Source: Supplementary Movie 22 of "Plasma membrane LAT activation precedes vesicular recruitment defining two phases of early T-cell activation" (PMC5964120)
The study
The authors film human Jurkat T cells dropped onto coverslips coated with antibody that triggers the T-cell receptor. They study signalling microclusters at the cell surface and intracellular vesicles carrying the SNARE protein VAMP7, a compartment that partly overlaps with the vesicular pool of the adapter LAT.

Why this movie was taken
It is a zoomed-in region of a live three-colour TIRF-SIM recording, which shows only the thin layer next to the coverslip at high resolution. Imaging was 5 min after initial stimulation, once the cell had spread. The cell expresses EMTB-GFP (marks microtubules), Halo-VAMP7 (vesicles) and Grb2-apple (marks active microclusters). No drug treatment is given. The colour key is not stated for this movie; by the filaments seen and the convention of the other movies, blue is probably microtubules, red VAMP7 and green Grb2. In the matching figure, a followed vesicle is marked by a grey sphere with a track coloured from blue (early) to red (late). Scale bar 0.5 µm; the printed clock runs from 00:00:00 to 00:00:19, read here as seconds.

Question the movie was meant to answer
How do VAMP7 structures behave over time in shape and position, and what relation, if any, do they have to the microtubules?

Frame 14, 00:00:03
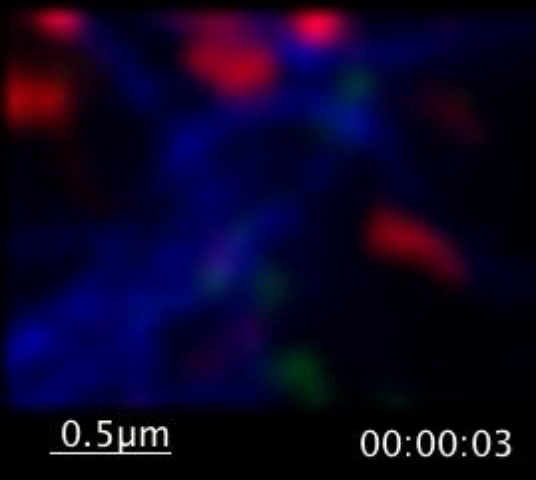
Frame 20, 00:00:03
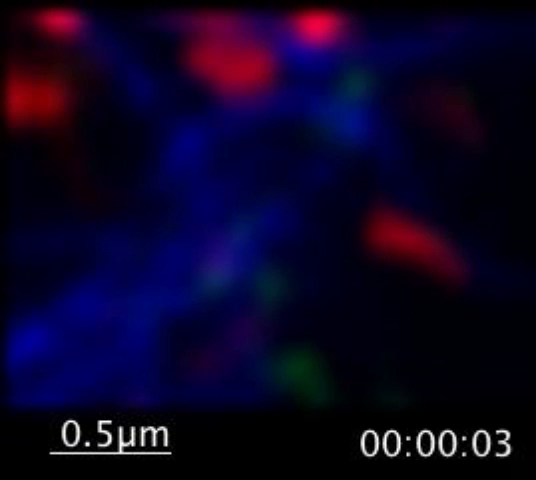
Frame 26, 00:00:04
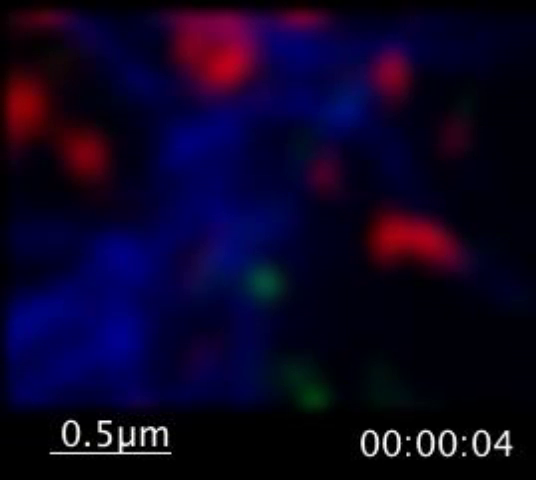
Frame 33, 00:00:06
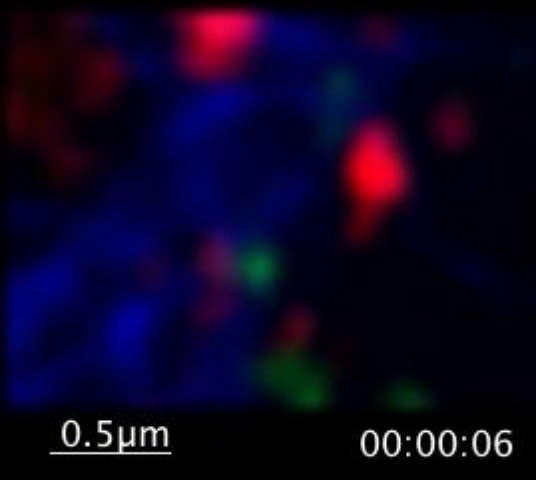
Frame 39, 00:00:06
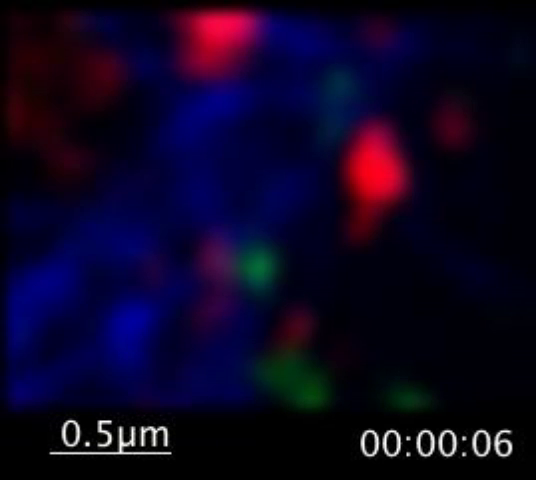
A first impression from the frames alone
A small VAMP7 structure stays at one filament-free site for about 12 s while others come and go. Seen: a weak VAMP7 structure is present at most time points from about 3 to 15 s, confined to a patch of about 0.1 by 0.2 µm. It is hard to find at 16-17 s, and a weak spot lies nearby at 18 s. It switches between streak, round spot and bent streak, and no clear microtubule lies beneath it. Very weak Grb2 specks adjoin this area at about 2, 4 and 7 s. The notes describe small vesicles mainly as short-lived, so this is a different class. Inference: it may be tethered or docked at the plasma membrane or cortical actin without a visible microtubule. Several vesicles visiting one site in turn is the main alternative.

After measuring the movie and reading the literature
Faint vesicle lingers away from visible microtubules
In one activated T cell, one faint VAMP7 spot was found within about 0.1 by 0.15 µm of one place, away from any clear microtubule, in 13 of 13 consecutive images; it looks like an ordinary parked vesicle, and what holds it there was not tested.

What was not tested comes first. Nothing here shows docking, tethering or actin holding: the movie has no actin label, fusion reporter or depth. One spot in one cell was followed closely.

Seen: a T cell spread on activating antibody moves VAMP7 vesicles along microtubules, but one dim VAMP7 spot at the side did not travel. The file has 20 distinct images; the spot is present in 13 of 13 from t3 to t15, within 0.09 x 0.15 µm. It is gone at t16-t17, and a spot appears 0.2 µm away at t18. Equal patches elsewhere in the microtubule-poor region hold a small spot 3.3% of the time, though this site was chosen because it persisted. Image drift is too small to explain it, and the whole-cell Movie 21 shows the same event.

Duration is uncertain. The zoom matches successive images of Movie 21 one for one, yet the clocks disagree, so the dwell is 12 or about 21 s.

One vesicle is the likelier reading (about 65%). Position and brightness change more smoothly than in shuffled order (joint p = 0.0002), and a low-threshold tracker follows it for 10 of 13 images. Against this, higher thresholds break the track, a spot had visited the site before the zoom began, and a 124-nm step at t10-t11 could be an exchange.

Freedom from microtubules is likely but not proven. The nearest clear filament is 0.2-0.4 µm away, or 0.3-0.8 µm in Movie 21. Yet blue is slightly raised under the spot in 8 of 13 images, and red spots elsewhere do not show matching bleed-through. Grb2 specks nearby are no clearer than some control patches.

The claim of a special class came out against. In Movie 21, 34% of faint tracks within 60 nm of a microtubule are long-lived, compared with 25 of 267 beyond 200 nm. Movie 23 shows lingering spots by eye only. With microtubules depolymerised in Movie 24, VAMP7 spots barely move, as the authors report, so a vesicle without a track is expected to stay put.

The paper reports slowing at microclusters and discusses docking, but does not measure dwell against microtubule distance; Fig. 5h follows the large body. Immobile and caged granules are already described in NK cells. What is left is one new example of a known behaviour. Faster raw three-colour imaging with actin and fusion markers would decide.

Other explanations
(1) Several vesicles using one site in turn (about 20%). For: faint movers pass nearby at t0-t3; a spot occupied the site about six Movie 21 images before t0 and was gone in the next; 124-nm step at t10-t11; breaks at higher thresholds. Against: joint order of position and brightness, 3.3% off-site occupancy.
(2) A vesicle on a microtubule too dim or too high for the TIRF layer (about 12%). For: blue raised under the spot in 8 of 13 images. Against: the bump is spot-shaped, not a filament (by eye), and near zero or negative in 5 of 13. Bleed-through and video colour coding are other sources, but red spots elsewhere show no rise of blue with red (slope about -0.02), so bleed-through is not demonstrated.
(3) Noise, drift or compression (about 3%). Against: seen in separately encoded Movie 21, dark local background, small shifts.
(4) Held by a dim Grb2 microcluster; overlaps with the main explanation. Green specks near the site at 3 times (t2, t4, t7), with control patches as bright in some images. Not shown.

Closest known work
Nearest opened, same system: PMC5964120 (source): reduced mobility at microclusters and flares, arrest without microtubules. Left as new: one example of a lingering VAMP7 spot away from visible microtubules while they are intact, not described there. Nearest opened, other system: PMC2943471, NK-cell lytic granules tracked by TIRF and 3D confocal, with immobile, caged, random and directed classes; movement at the membrane needs actin and microtubules and changes with Rab27a loss. Same: mixed mobile and immobile vesicles near a lymphocyte membrane; differs: lytic granules, unstimulated NK cells, no VAMP7. PMC7870797 (review, passages opened): restates slowing and longer contact at microclusters, and docking, fusion or kiss-and-run. Not opened, abstracts only: PMC3906151 (free, caged and directed secretory vesicles in chromaffin cells); PMC7916135 and PMC6599081 (LAT/VAMP7 vesicle transport).

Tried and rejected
Counting 121 frames as independent times: rejected, only 20 images. First localisation was captured by neighbouring bright bodies at t4 and t6; redone with separate peaks. A fixed blue cut-off put almost all tracks 'on' microtubules; replaced by ridge distance. First nocodazole deduplication kept 50 images by a median cut; redone with a fixed cut, 64 images. 'Long dwell is special to filament-free sites': came out against. Among faint tracks, 230 of 683 (34%) within 60 nm of a ridge last 10 images or more, against 16 of 151 (11%) at 200-400 nm and 9 of 116 (8%) beyond 400 nm; brightness, crowding and threshold confound this. 'A unique site': not supported, a weak spot also recurs near the upper microtubule crossing at about t9-t17 (by eye), and random-patch runs of 9-16 images occur at a few other places, mostly bright bodies or the left edge. Nocodazole numbers are one cell with different display scaling. The one-vesicle estimate was lowered from 70% to 65% and the holding reading from 0.15 to 0.10 on recheck.

